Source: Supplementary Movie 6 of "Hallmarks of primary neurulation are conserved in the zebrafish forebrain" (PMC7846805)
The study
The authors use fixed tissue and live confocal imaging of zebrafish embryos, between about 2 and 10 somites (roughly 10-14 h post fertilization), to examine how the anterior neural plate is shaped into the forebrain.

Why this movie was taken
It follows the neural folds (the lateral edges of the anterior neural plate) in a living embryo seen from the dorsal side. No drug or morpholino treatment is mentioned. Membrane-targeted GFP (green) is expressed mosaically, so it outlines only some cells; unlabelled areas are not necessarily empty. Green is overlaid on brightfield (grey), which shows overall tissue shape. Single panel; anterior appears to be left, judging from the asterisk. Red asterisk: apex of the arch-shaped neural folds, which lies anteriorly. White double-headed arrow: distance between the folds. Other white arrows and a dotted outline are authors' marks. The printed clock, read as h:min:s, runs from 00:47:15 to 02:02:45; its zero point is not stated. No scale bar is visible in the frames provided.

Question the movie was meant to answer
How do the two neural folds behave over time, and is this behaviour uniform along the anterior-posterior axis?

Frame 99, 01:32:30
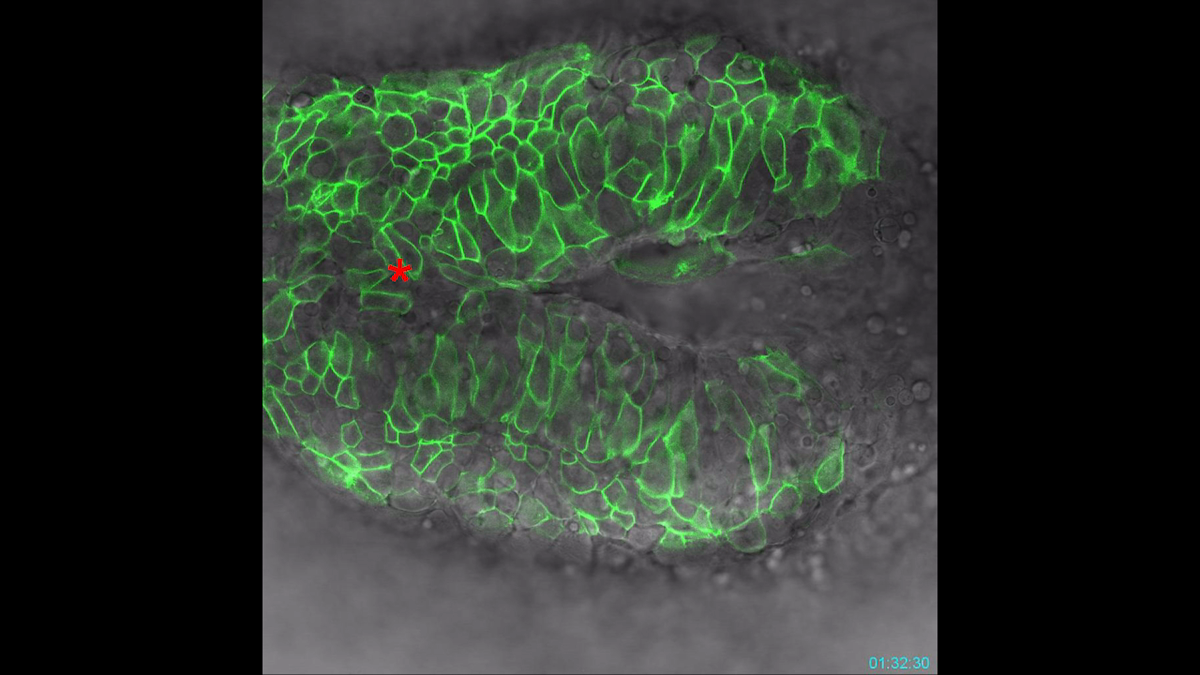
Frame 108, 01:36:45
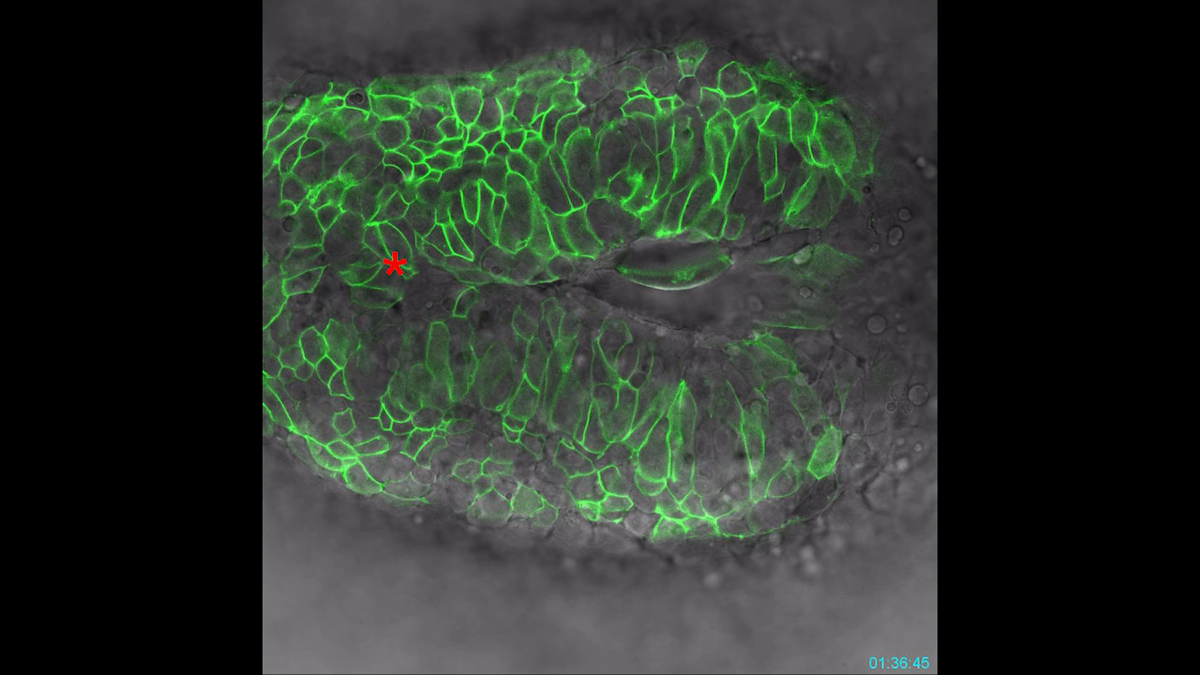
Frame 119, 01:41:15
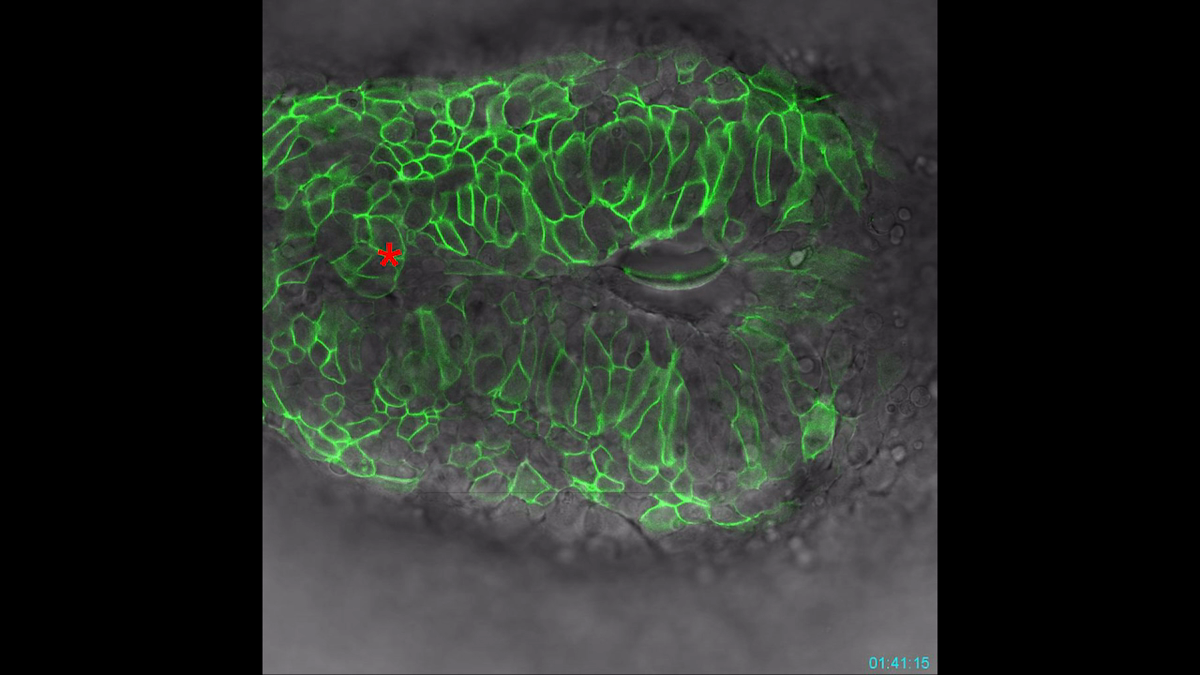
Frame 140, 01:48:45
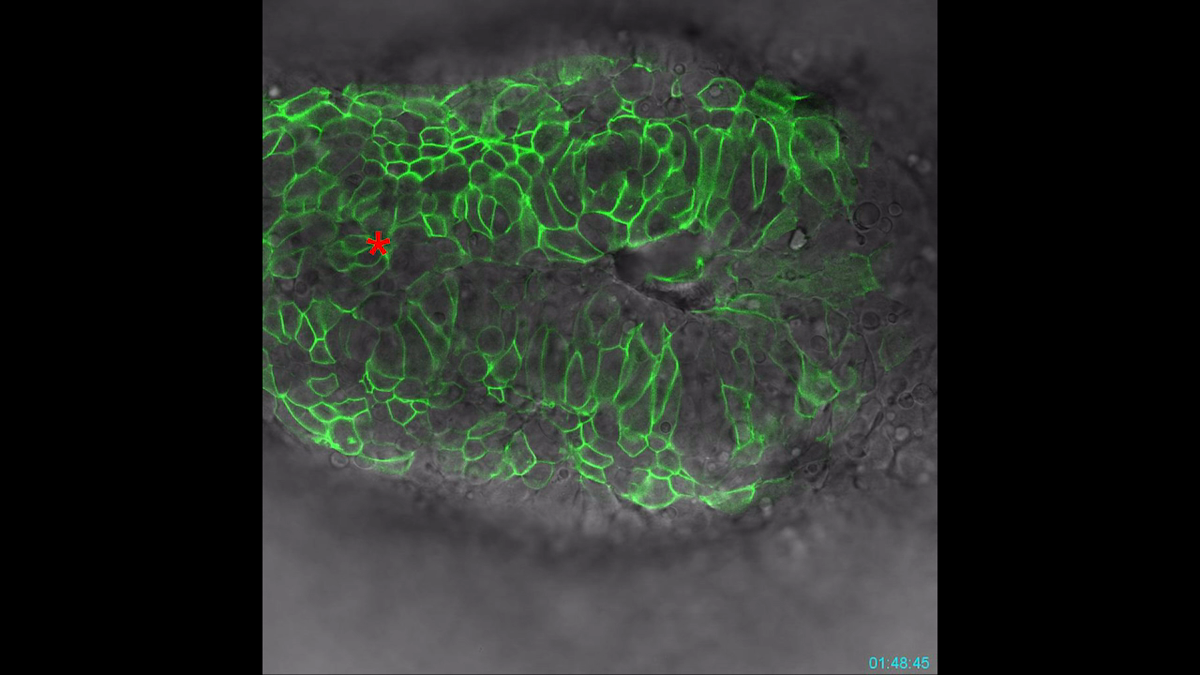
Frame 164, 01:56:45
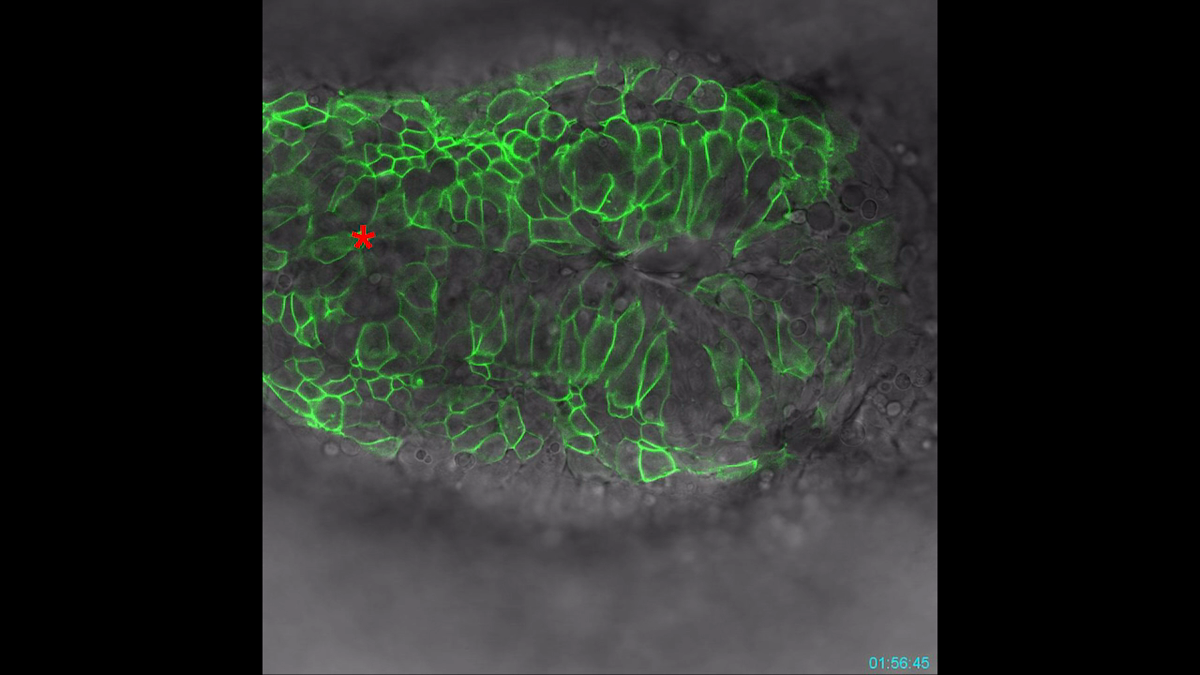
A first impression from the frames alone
The front zipper seems to stall when it reaches the surface cell, then resume as that cell's margin disappears. Frames: the mouth of the gap moves backward clearly up to about frame 108. The front corner then stays at nearly the same place until about frame 149, while the rear waist narrows. The surface cell's curved margin spans the opening through this pause. After about frame 149 that margin withdraws or fades, and the front corner moves inward again as the opening shrinks. Inference: the covering cell, or its attachment to the fold edges, could resist front closure. The zipper may instead wait for the rear site, or both changes may follow one depth shift. The timing is only a coincidence in one embryo.

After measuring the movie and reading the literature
Front zipper slows, but surface cell is not brake
In one zebrafish embryo the front corner of the closing forebrain groove slows for about eight minutes, starting later than first reported and never fully stopping relative to the tissue, and the suspected surface cell pulls away from that corner as the slow phase begins rather than at its end.

The main limit comes first: this is one embryo, one optical plane and one slow episode, and no single corner edge can be followed across its start. Backward tracking moves to a new edge near 101 min; forward tracking stays on the old edge through frame 132 in 9 of 9 settings. A thin striated film leaves the mouth at that moment, so the apparent jump is a hand-off between structures, not shown zipper motion.

As the zebrafish forebrain closes, the folds meet at the front and the mouth of the groove moves backward like a zipper; a second meeting point behind makes an eye-shaped opening. The first reader saw the front corner stop at about frame 108, under a surface (EVL/periderm) cell's margin, and restart when that margin vanished.

A slowdown is present. After reading the clock frame by frame, the corner was still moving at frame 108 and holds steady only from about frame 124 to 149, eight minutes. In the image it moves 0.34±0.11 px/min, but the cells beside it drift forward, so against them it still gains 0.7 (upper fold) to 1.8 (lower fold). The mean, 1.2, compares with about 3.3 before the hand-off. The resumption is clear in only 1 of 4 reference frames.

The surface-cell brake has the wrong order in the one cell available. Its front end is 12 px from the corner before the slow phase, recedes to about 33 px as that phase begins, and stays away until it is lost at about 114.5 min, after any speed-up at about 112 min. Attachments outside the plane remain untested.

Fold convergence fell about 40% in both columns beside the corner, and in 6 of 8 column pairs overall. The mouth was also wider than before, by eye. Together these predict roughly the speeds seen before and during the slow phase, but not the faster later motion, and the mouth narrows rather than blunts during the slow phase. That convergence and shape cause the slowdown is inference. A pure depth artefact remains a serious rival.

The source paper reports two closure points and zippering from both ends, with no corner speed or pause. It says surface cells are drawn in and later let go as the folds fuse, which accounts for the vanishing margin, and that the layer's role could not be tested. The nearest later paper saw this opening in 30 of 30 controls, with periderm bridging the groove until fusion. What is left is a time course in one embryo. Neither of two other movies opened shows this corner.

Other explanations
1. Surface-cell margin as a brake at the corner (first reader). Counted on 1 cell. FOR: the margin lies in the eye throughout the slow phase and is lost near its end; the corner is faster after 111 min, though clearly so in 1 of 4 frames, and the convergence arithmetic does not explain that. AGAINST: its front end leaves the corner as the slow phase begins (gap 12.5 to about 33 px, 103-106 min) and stays 29-35 px away; any speed-up (about 112 min) precedes its loss (about 114.5 min); local convergence does not clearly rebound (2.21 and 3.03 against 3.15 and 2.79). Attachment out of plane or by unlabelled cells is not excluded. Needs ablation; not testable here. Likelihood 0.08.
2. Depth artefact as the whole story: one plane cutting a sloping mouth and a dipping surface layer. FOR: forward tracks fail to bridge the hand-off (9 of 9 stay on the early edge through f132); film and margin leave the plane in sequence; brightfield sharpness drifts from about 15 to 12-13. AGAINST: no sustained sharpness change at 103 min; fold-cell tracks stay continuous (minimum pairwise NCC 0.67-0.89). Likelihood 0.29.
3. The front waits for the rear closure point. FOR: C2 is annotated at 01:44:45, within the slow phase. AGAINST: one coincidence, no causal test. Likelihood 0.08.

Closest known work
Nearest: PMC10659374 (opened). In 30 of 30 control zebrafish embryos the eye-shaped opening forms and zippers, predominantly front to back; periderm separates slightly, bridges the groove until the folds fuse, and its contribution is left open. Same opening and same layer. Left as new here: only the time course of one corner in one embryo, a slowdown without a shown cause.
PMC12509490 (opened, passages): EVL and neural plate in intimate contact and probably adherent in the hindbrain, with a gap at the midline; different region, no zipper.
PMC8126771 (opened, passages): mouse hindbrain neuropore; tissue geometry sets unequal rostral and caudal zipper speeds; different animal and tissue.
PMC13754217 (opened, passages): mouse spinal zippering, stalling when adhesion is perturbed; no periderm cell.
PMC7614165 (opened, passages): protocol; no pause found in the passages.
PMC7846805: the source paper (opened).

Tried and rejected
File-frame timing (freeze frames). Image coordinates alone (the folds drift differently). Rates across 100-103 min, including 5.7-6.9 px/min (edge hand-off). Single-edge forward tracking as a replacement: it locks onto an old edge and misses the visible mouth in most settings. Margin segmentation before f119 (incomplete). Corner after f156 (a shadow; the fall to 607 px at f160 is not closure). A claim that the mouth blunts progressively during the slow phase: rejected, it narrows. Frames carrying printed outlines or arrows (about 110-112, 128-131, 144-147, 161-163) were not used for tracking. The clock series in a check assumed fixed 30 s steps and was replaced by direct reading.

